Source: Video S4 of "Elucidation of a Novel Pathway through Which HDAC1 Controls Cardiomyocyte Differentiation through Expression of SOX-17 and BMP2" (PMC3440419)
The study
The authors stably knock down the histone deacetylase HDAC1 in mouse embryonic stem (ES) cells with shRNA, let the cells differentiate as embryoid bodies (EBs), and test what HDAC1, Sox-17 and BMP2 do in differentiation towards heart muscle cells.

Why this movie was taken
It is one of four movies of living EBs: wild type (S1), HDAC1 knockdown (S2), HDAC1 knockdown with ectopic Sox-17 (S3), and HDAC1 knockdown treated with BMP2 (S4). The file order points to the BMP2-treated one; the caption covers S3 and S4 together and nothing in the frames labels it. In the paper, EBs form in hanging drops for two days, with BMP2 given during these first two days, and are then plated on gelatin-coated dishes. Single panel, apparently transmitted light in colour; no fluorescent marker is mentioned. Day of differentiation, frame interval and scale are not given.

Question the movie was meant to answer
Does any part of this embryoid body contract spontaneously, and if so where and with what rhythm?

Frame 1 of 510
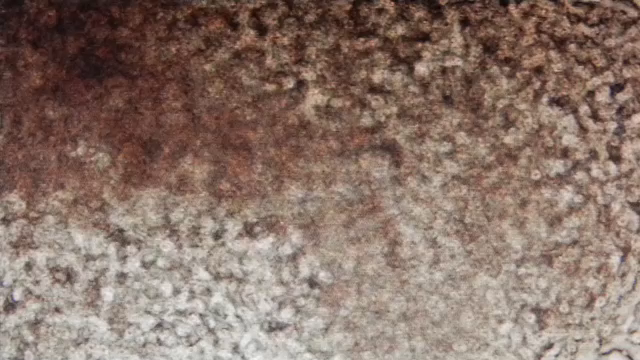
This is part of an embryoid body, a mass of differentiating mouse ES cells that, once plated on gelatin, attaches and spreads. Its cells normally form all three germ layers, and some of the mesoderm becomes cardiomyocytes, helped by signals from neighbouring endoderm. The endodermal transcription factor Sox-17 and the secreted ligand BMP2 both belong to that signalling. HDAC1 removes acetyl groups from histones and so helps set which lineage genes can switch on. If this is the BMP2-treated knockdown, as the file order suggests, it asks whether an early pulse of BMP2 lets HDAC1-depleted cells still reach a working cardiac state.

Beating would be the functional readout. In ES-derived cardiomyocytes generally, pacemaker-like cells depolarise spontaneously, gap junctions pass the action potential on, and each calcium rise makes the sarcomeres shorten, tugging on the cells around them.

Here the tissue is thick and many-layered toward the upper left, where it blocks most of the light, and thins below and to the right, where small rounded cell outlines, packed together, become visible. The thinner part is probably outgrowth from the core. Nothing in the shape of these cells identifies cardiomyocytes, and one still frame cannot show contraction, so whether and where this body beats remains open.

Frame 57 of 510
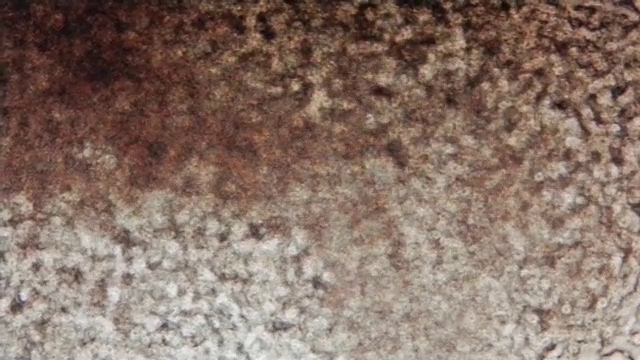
A patch of tissue in the middle of the embryoid body, where the thick core gives way to thinner outgrowth, probably contracts at the end of this interval. It holds its shape until about frame 48, then deforms abruptly and is fully drawn in by about frame 54: a curved dark fold shortens into a compact spot, and a dark spot appears in the tissue just above it. The tissue converges on a site in the outgrowth a little beyond that second spot. The fold is pulled toward it from one side and outgrowth cells from the other, while the darkest part of the core barely moves, so this is not the whole dish sliding or a general change of focus.

A quiet period followed by a sudden inward pull is what a coupled group of cardiomyocytes would produce when an action potential releases calcium and the sarcomeres shorten together. Cell migration would usually creep rather than jump. The fold is then probably a towed marker and the force-producing cells may lie at the convergence site or deeper. Outgrowth around a small round cell farther out follows about three frames later, as dragged or later-activated tissue would. Relaxation has not been seen, so one displacement does not yet establish a beat, let alone a rhythm.

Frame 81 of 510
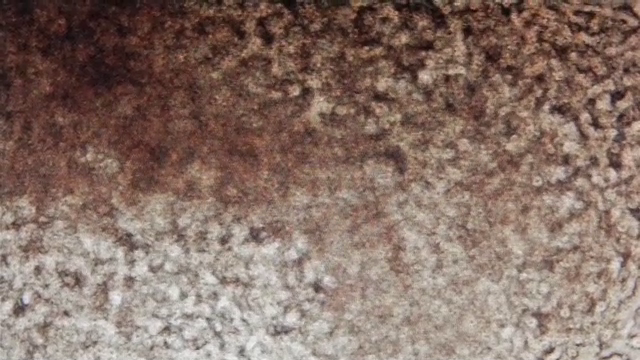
The contracting patch relaxes, which completes the cycle left open at frame 57 and makes this very probably one beat. The compact dark spot lengthens back into the curved fold at the border between core and outgrowth, and the extra dark spot above it fades. Half of the recovery is over by about frame 61 and most of it by frame 69; the patch then keeps its resting shape to frame 81. Outgrowth farther out, around the small round cell, lets go some six frames later than the patch, as tissue that was pulled along, or activated later, would.

Recoil within about a dozen frames, back to the earlier shape, argues against migration or lasting rearrangement. It fits cardiomyocytes in which, as known from other work, calcium is pumped back into the sarcoplasmic reticulum and out of the cell, the cross-bridges release, and stretched neighbouring tissue helps pull the patch back. The stillness afterward is probably a resting interval while pacemaker-like cells drift toward threshold. A second contraction is needed before a rhythm can be claimed, and which cells generate the force remains hidden.

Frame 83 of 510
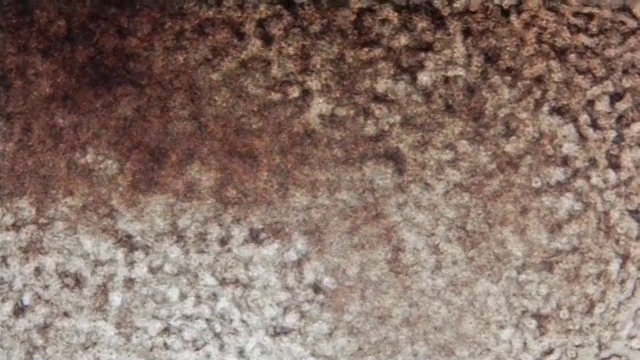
The embryoid body does not contract over these two frames. The fold stays in its curved resting shape and the tissue above it keeps the resting pattern it has held since about frame 69. The thick core, the thin outgrowth on its other side and the outgrowth beyond the fold all begin to shift together, which points to the dish or camera starting to move.

If the event around frame 54 was a beat, the pacemaker-like cells are presumably still between action potentials and the cardiomyocytes stay relaxed, with cytosolic calcium low. Nothing yet gives a first interval.

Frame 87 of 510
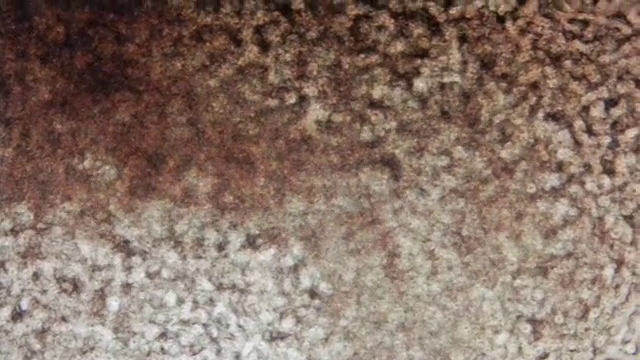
The embryoid body does not contract in this interval. The fold keeps its curved resting shape and neighbouring cells keep their arrangement, while all the tissue, core and both areas of outgrowth alike, travels steadily in nearly one direction over these four frames.

This is movement of the dish or camera. The outer outgrowth travels somewhat farther, but a slight overall change of scale accounts for that, so no towing by hidden cardiomyocytes is needed. The contrast with the earlier event is useful: there the tissue was drawn toward one site from several sides and the core stayed put, whereas here everything moves together and no site draws in. The patch is therefore still at rest, and no interval or rhythm can yet be given.

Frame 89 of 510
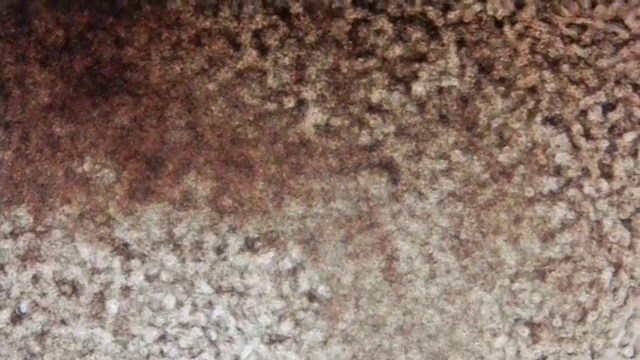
The embryoid body remains relaxed. The fold between core and outgrowth stays curved and does not draw up into the compact spot of the first beat, and outgrowth cells keep their neighbours. Core and outgrowth continue the same shared displacement, with a slight overall change of scale, so the dish or camera is still moving.

The tissue itself reports no new force: no site draws in and nothing recoils. The first contraction remains the only probable beat, and any pacemaker-like cells are probably still drifting toward threshold. These frames give no interval for a rhythm.

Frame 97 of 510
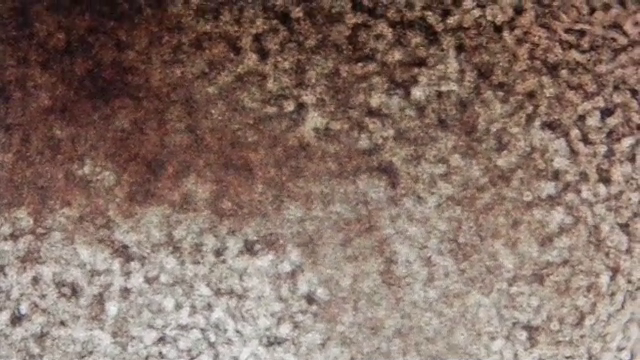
The embryoid body does not contract here: the fold between core and outgrowth keeps its curve instead of drawing into a compact spot, and cells in the outer outgrowth keep their neighbours. The shared displacement slows and ends. Over its whole course the tissue has shifted, turned very slightly and shrunk by about one and a half per cent equally in both directions, which explains why the outer outgrowth seemed to travel farther. That is movement of the dish or camera, with a small change of magnification, and not traction.

No recoil follows, unlike the first beat, in which the patch shortened abruptly and recovered within about a dozen frames. Any pacemaker-like cells in the patch are therefore probably still between beats, and the interval after that first probable beat remains open.

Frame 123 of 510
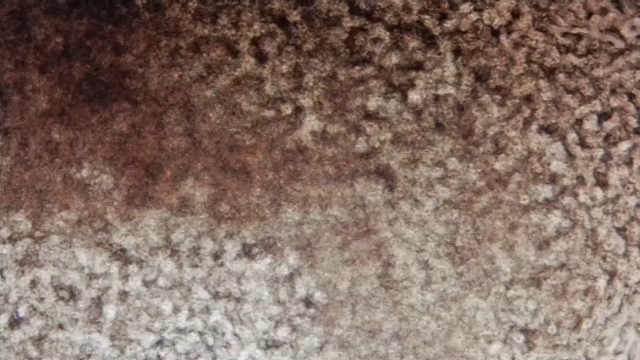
The embryoid body stays mechanically quiet through almost all of this interval. The fold between core and outgrowth keeps its curve and does not draw into the compact spot of the first beat, and cells in the outer outgrowth keep their neighbours and spacing. What little movement there is amounts to a slight, widely shared drift of the dish or camera. At frame 123 the fold may be just starting to thicken, but this is barely above the variation of the resting patch.

The patch has now rested more than 50 frames since it recovered from its first beat, and about 75 frames have passed since that beat began. Cardiomyocytes between beats would look like this: calcium low, cross-bridges released, and pacemaker-like cells depolarising slowly toward threshold. Until a second contraction appears, slow firing cannot be told from firing that stopped, and no rhythm is established.

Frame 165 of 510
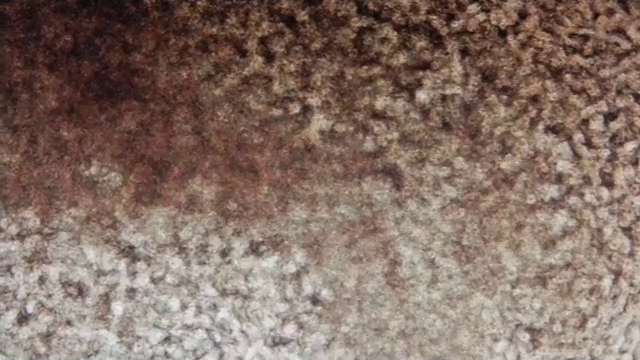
The patch at the border between core and outgrowth contracts a second time and relaxes fully. Soon after frame 123 the curved fold draws up into the compact spot and the dark spot reappears in the tissue above it; shortening is greatest near frame 131, half undone by about frame 136, and the fold is curved again by about frame 140. The small round cell's surroundings, farther out, again follow the patch by three to four frames. The same tissue deforms in the same order as in the first beat, and its recoil is seen, so coupled cardiomyocytes are now a much better explanation than a chance mechanical disturbance.

The onsets are about 75 frames apart, which gives the first interval and suggests that pacemaker-like cells need that long to reach threshold again.

From about frame 150 core and outgrowth shift together and turn slightly without any local shortening. This later movement is drift of the dish or camera and not a beat.

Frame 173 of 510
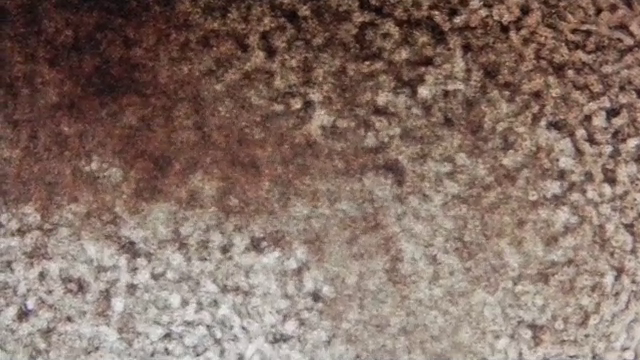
The embryoid body does not contract over these eight frames. The fold between core and outgrowth keeps its resting curve and nearby cells keep their neighbours, while the shared drift seen before frame 165 continues for a few frames without any site drawing in.

The patch is now some 30 frames past its recovery from the second beat. If the first interval of about 75 frames is typical, the cardiomyocytes should still be at rest here, with calcium cleared and pacemaker-like cells depolarising slowly. The quiet fits that but cannot test it, since two beats give only one interval.

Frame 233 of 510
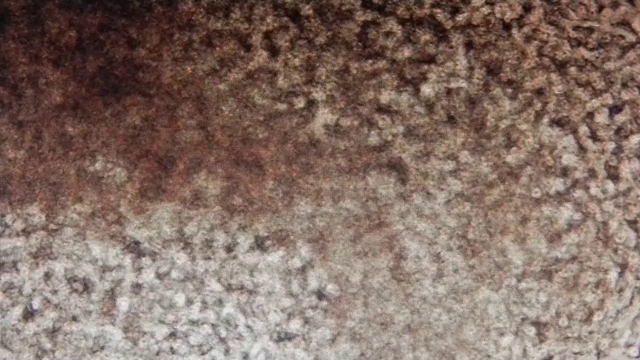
The patch contracts a third time and recovers. It is at rest until about frame 198; by frame 204 the curved fold is a compact spot and the dark spot has returned above it. Shortening peaks near frame 206, is half undone by frame 212, and the curved fold is back by about frame 218. The patch then stays quiet to frame 233. Outgrowth around the small round cell again follows by about three frames and lets go later, as dragged or later-activated tissue would.

This beat starts about 76 frames after the second, almost the same spacing as between the first two. Three like contractions at one site and two nearly equal intervals suggest a steady pacemaker: spontaneous depolarisation, presumably in one dominant group of cells, recruits the same coupled cardiomyocytes each time. Each contraction also stays more than half shortened for about eleven frames, so calcium release and clearance seem to repeat closely. Slow drift of the dish or camera continues between beats.

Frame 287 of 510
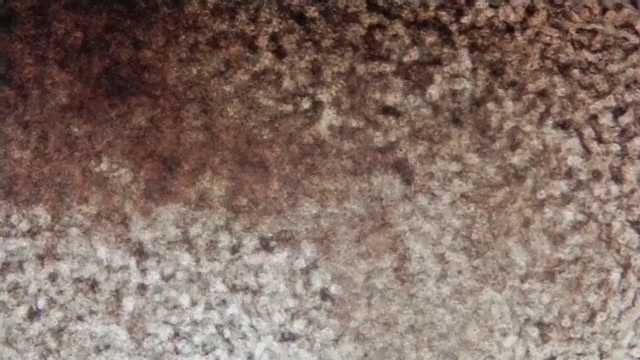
The patch at the border between core and outgrowth contracts a fourth time. It stays quiet until about frame 275; by frame 278 the curved fold has largely drawn up into a compact dark spot and the dark spot has appeared in the tissue above it. Shortening peaks near frame 282. By frame 287 the fold is still compact but has begun to let go.

A change in how sharply distant cells appear accompanies the beat. Some tilting or lifting of connected tissue is therefore likely, but the fold and the tissue above it reshape selectively, in the same way as before, and the core hardly moves.

Coupled cardiomyocytes probably shorten here, perhaps in a deeper layer, after a spontaneous action potential raises calcium. The onset is about 76 frames after the third, so three successive intervals now agree within about a frame. That is regular beating, the pattern expected when one dominant pacemaker group drives the whole patch.

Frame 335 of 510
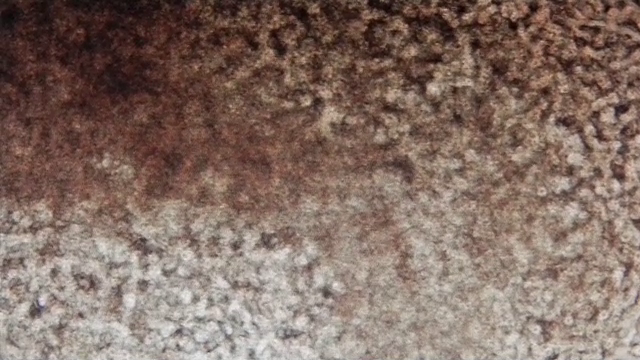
The contracting patch relaxes, which completes its fourth beat. The compact dark spot at the border between core and outgrowth draws out again into the curved fold, and the extra spot above it fades. Half of the recoil is over by about frame 289 and nearly all by frame 303; the patch then stays quiet to frame 335.

Cells in the thin outgrowth beside the core shift slightly and look crisper as the patch lets go, then hold still. The contraction probably tilts or lifts these connected cells, and relaxation lowers them back. Because the change recurs with the beats, a chance focus change is an unlikely explanation.

Calcium removal is presumably ending the cross-bridge cycle, leaving a rest that takes up most of each cycle before the next spontaneous depolarisation. The recovery follows the same course as in the three earlier beats, which suggests that calcium handling in these cells is repeatable from beat to beat.

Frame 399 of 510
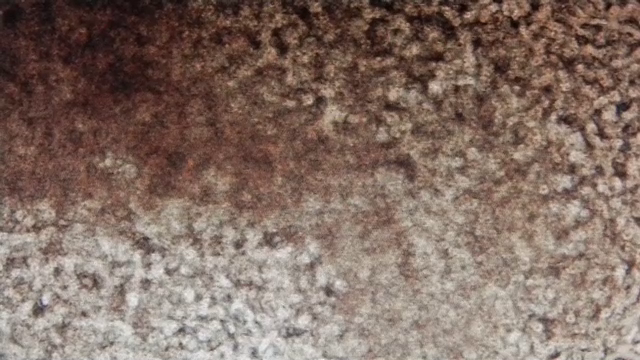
The patch at the border between core and outgrowth contracts a fifth time and recovers within this interval. It is at rest until about frame 352; by frame 356 the curved fold is compact, shortening peaks near frame 360, half of it is undone by about frame 365, and the fold is curved again by frame 372. Outgrowth beyond it changes in sharpness three to four frames later, and the small round cell briefly loses its clear outline before recovering. The tissue then stays quiet to frame 399.

This is a full beat, as strong as the others and staying more than half shortened for about eleven frames, as they did. It began about 77 frames after the fourth. The four intervals so far, about 75, 76, 76 and 77 frames, are nearly equal with perhaps a very slight lengthening. Pacemaker-like cells are therefore firing steadily and recruiting the same coupled cardiomyocytes each time, with no sign of missed or weak beats.

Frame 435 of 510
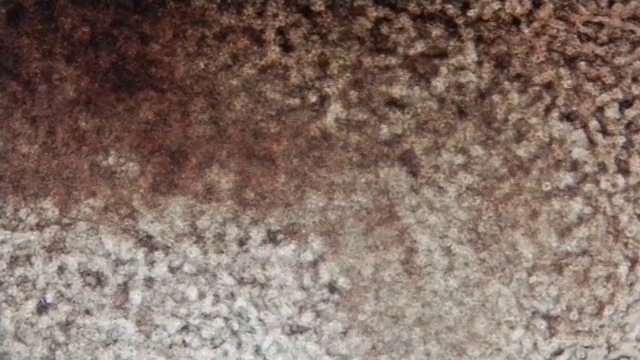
The patch at the border between core and outgrowth begins a sixth contraction. It rests until about frame 428; by frame 435 the curved fold has shortened into the compact spot of the earlier beats, and the tissue above it is rearranged, with a pale strand of outgrowth losing its outline. Around the small round cell, farther out, deformation is only starting, since this region regularly follows the patch by three to four frames. Cells in the thin outgrowth beside the core change in sharpness, so some tilting accompanies the contraction, but the fold again reshapes selectively.

Onset falls about 77 frames after the fifth, continuing the steady pace of one beat per 75 to 77 frames. Pacemaker-like cells evidently recruit the coupled cardiomyocytes on every cycle, with no gap or failed beat so far. The consistent lag between the patch and outlying cells could be the action potential spreading through gap junctions or, at least as likely, soft tissue being dragged late. Relaxation has not yet appeared.

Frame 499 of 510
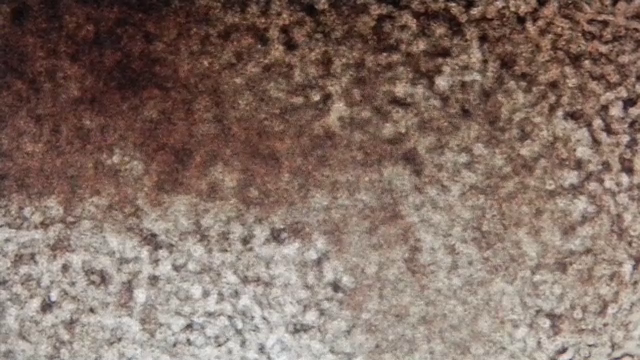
The contracting patch relaxes from its sixth beat, rests, and starts a seventh by the end of the interval. Half of the recoil is over by about frame 442, and by about frame 449 the compact spot at the border between core and outgrowth has drawn out into the curved fold, as fast as in earlier beats. The fold then stays curved and the tissue above it stays at rest until about frame 494. By frame 499 the fold is compact again and the dark spot has returned above it, the pairing seen in every beat.

This seventh onset falls about 66 frames after the sixth, some ten frames sooner than the 75 to 77 frames that separated all earlier beats. If frames are evenly spaced, the pacemaker-like cells reached threshold early. A faster spontaneous depolarisation or an early impulse from another cell group are both possible, but one short interval cannot show an acceleration. Recoil from the latest contraction remains unseen.

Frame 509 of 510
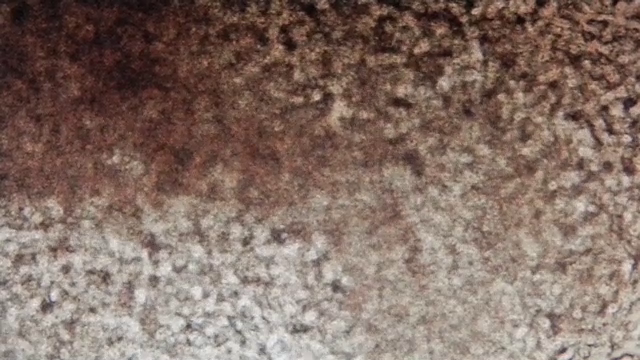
The patch at the border between core and outgrowth completes its seventh contraction and is letting go as the movie ends. The fold tightens further after frame 499, is most compact near frame 502, and has begun to spread again by frame 509, where the patch is about half relaxed. It therefore looks similar at frames 499 and 509, once on the way in and once on the way out. Outgrowth around the small round cell, which follows the patch by three to four frames, is still fully deformed. The partial recoil and the usual order make this a beat like the six before it, and a lasting focus change is unlikely.

Overall, this embryoid body very probably contracts spontaneously, at one site and regularly: seven beats, about 75 to 77 frames apart until the last interval of about 66. If it is the BMP2-treated knockdown, HDAC1-depleted cells can form working, coupled cardiomyocytes. Whether BMP2 is responsible needs the untreated knockdown, scored over many bodies, and without a frame interval no beating rate follows.

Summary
This embryoid body, a mass of differentiating mouse ES cells, very probably contains coupled cardiomyocytes near the border between its thick core and thinner outgrowth. In such cells generally, a spontaneous action potential raises calcium, the sarcomeres shorten, and connected tissue is towed along until calcium is cleared. Here a curved fold draws into a compact spot, a dark spot appears above it, and both then recover.

The patch beats seven times. Contractions begin at about frames 48, 123, 199, 275, 352, 429 and 496 and peak near 54, 131, 206, 282, 360, 437 and 502. Each stays more than half shortened for about eleven frames and is over some 20 frames after it starts; the seventh is only about half relaxed when the movie ends. The beats are alike in form and similar in strength. Shared shifts at 82–97 and 150–172 involve no local shortening; they come from the dish or camera, with a small change of magnification in the first. Surrounding cells keep their neighbours throughout.

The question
Yes, with one part open. The body contracts spontaneously at one site. The tissue converges on a point in the outgrowth a little beyond the fold: the fold is pulled toward it from one side and outgrowth cells from the other, while the darkest core hardly moves. A general focus change or sliding dish would not do this seven times at the same site.

The rhythm is regular: successive intervals are about 75, 76, 76, 77, 77 and 66 frames, with no missed beats. Only the last is clearly shorter. Without a frame interval there is no rate.

The companion movies support this reading. Local motion recurs about every 51 frames in one small area of the wild-type body and about every 35 frames in the Sox-17 body. The untreated knockdown shows no repeating local motion, though that movie is short and its tissue very dark. Frame intervals are unknown, so these spacings cannot be compared as rates. One body per condition cannot show that BMP2 caused the beating, and elsewhere HDAC1-depleted mouse ES cells did form beating cardiomyocytes, even earlier than wild type [PMC6121517].

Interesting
The first five intervals are nearly constant, with a slight lengthening, and then one is ten frames shorter. A single dominant pacemaker group would explain the steadiness; the last beat could be an early impulse or the start of faster firing. I am confident of the regularity but not of the cause of the short interval. A longer recording with known timing and calcium imaging would separate these.

Outgrowth around a small round cell, farther out, deforms three to four frames after the patch in each beat, and lets go about six frames after it in the six whose release is seen. This could be conduction through gap junctions, but drag through soft tissue would also look like this and I favour it. Optical mapping of voltage together with motion would tell: conduction predicts a travelling action potential in those cells, whereas drag predicts none.

The convergence point lies beyond the fold, so the fold is probably a towed marker rather than the contractile tissue. Cardiomyocytes may sit at that point or beneath it, perhaps near endoderm that signals to mesoderm. I am fairly sure of the site but unsure of its cause. Staining the same body for cardiac troponin T, connexin 43 and Sox-17, across many bodies, would test this.

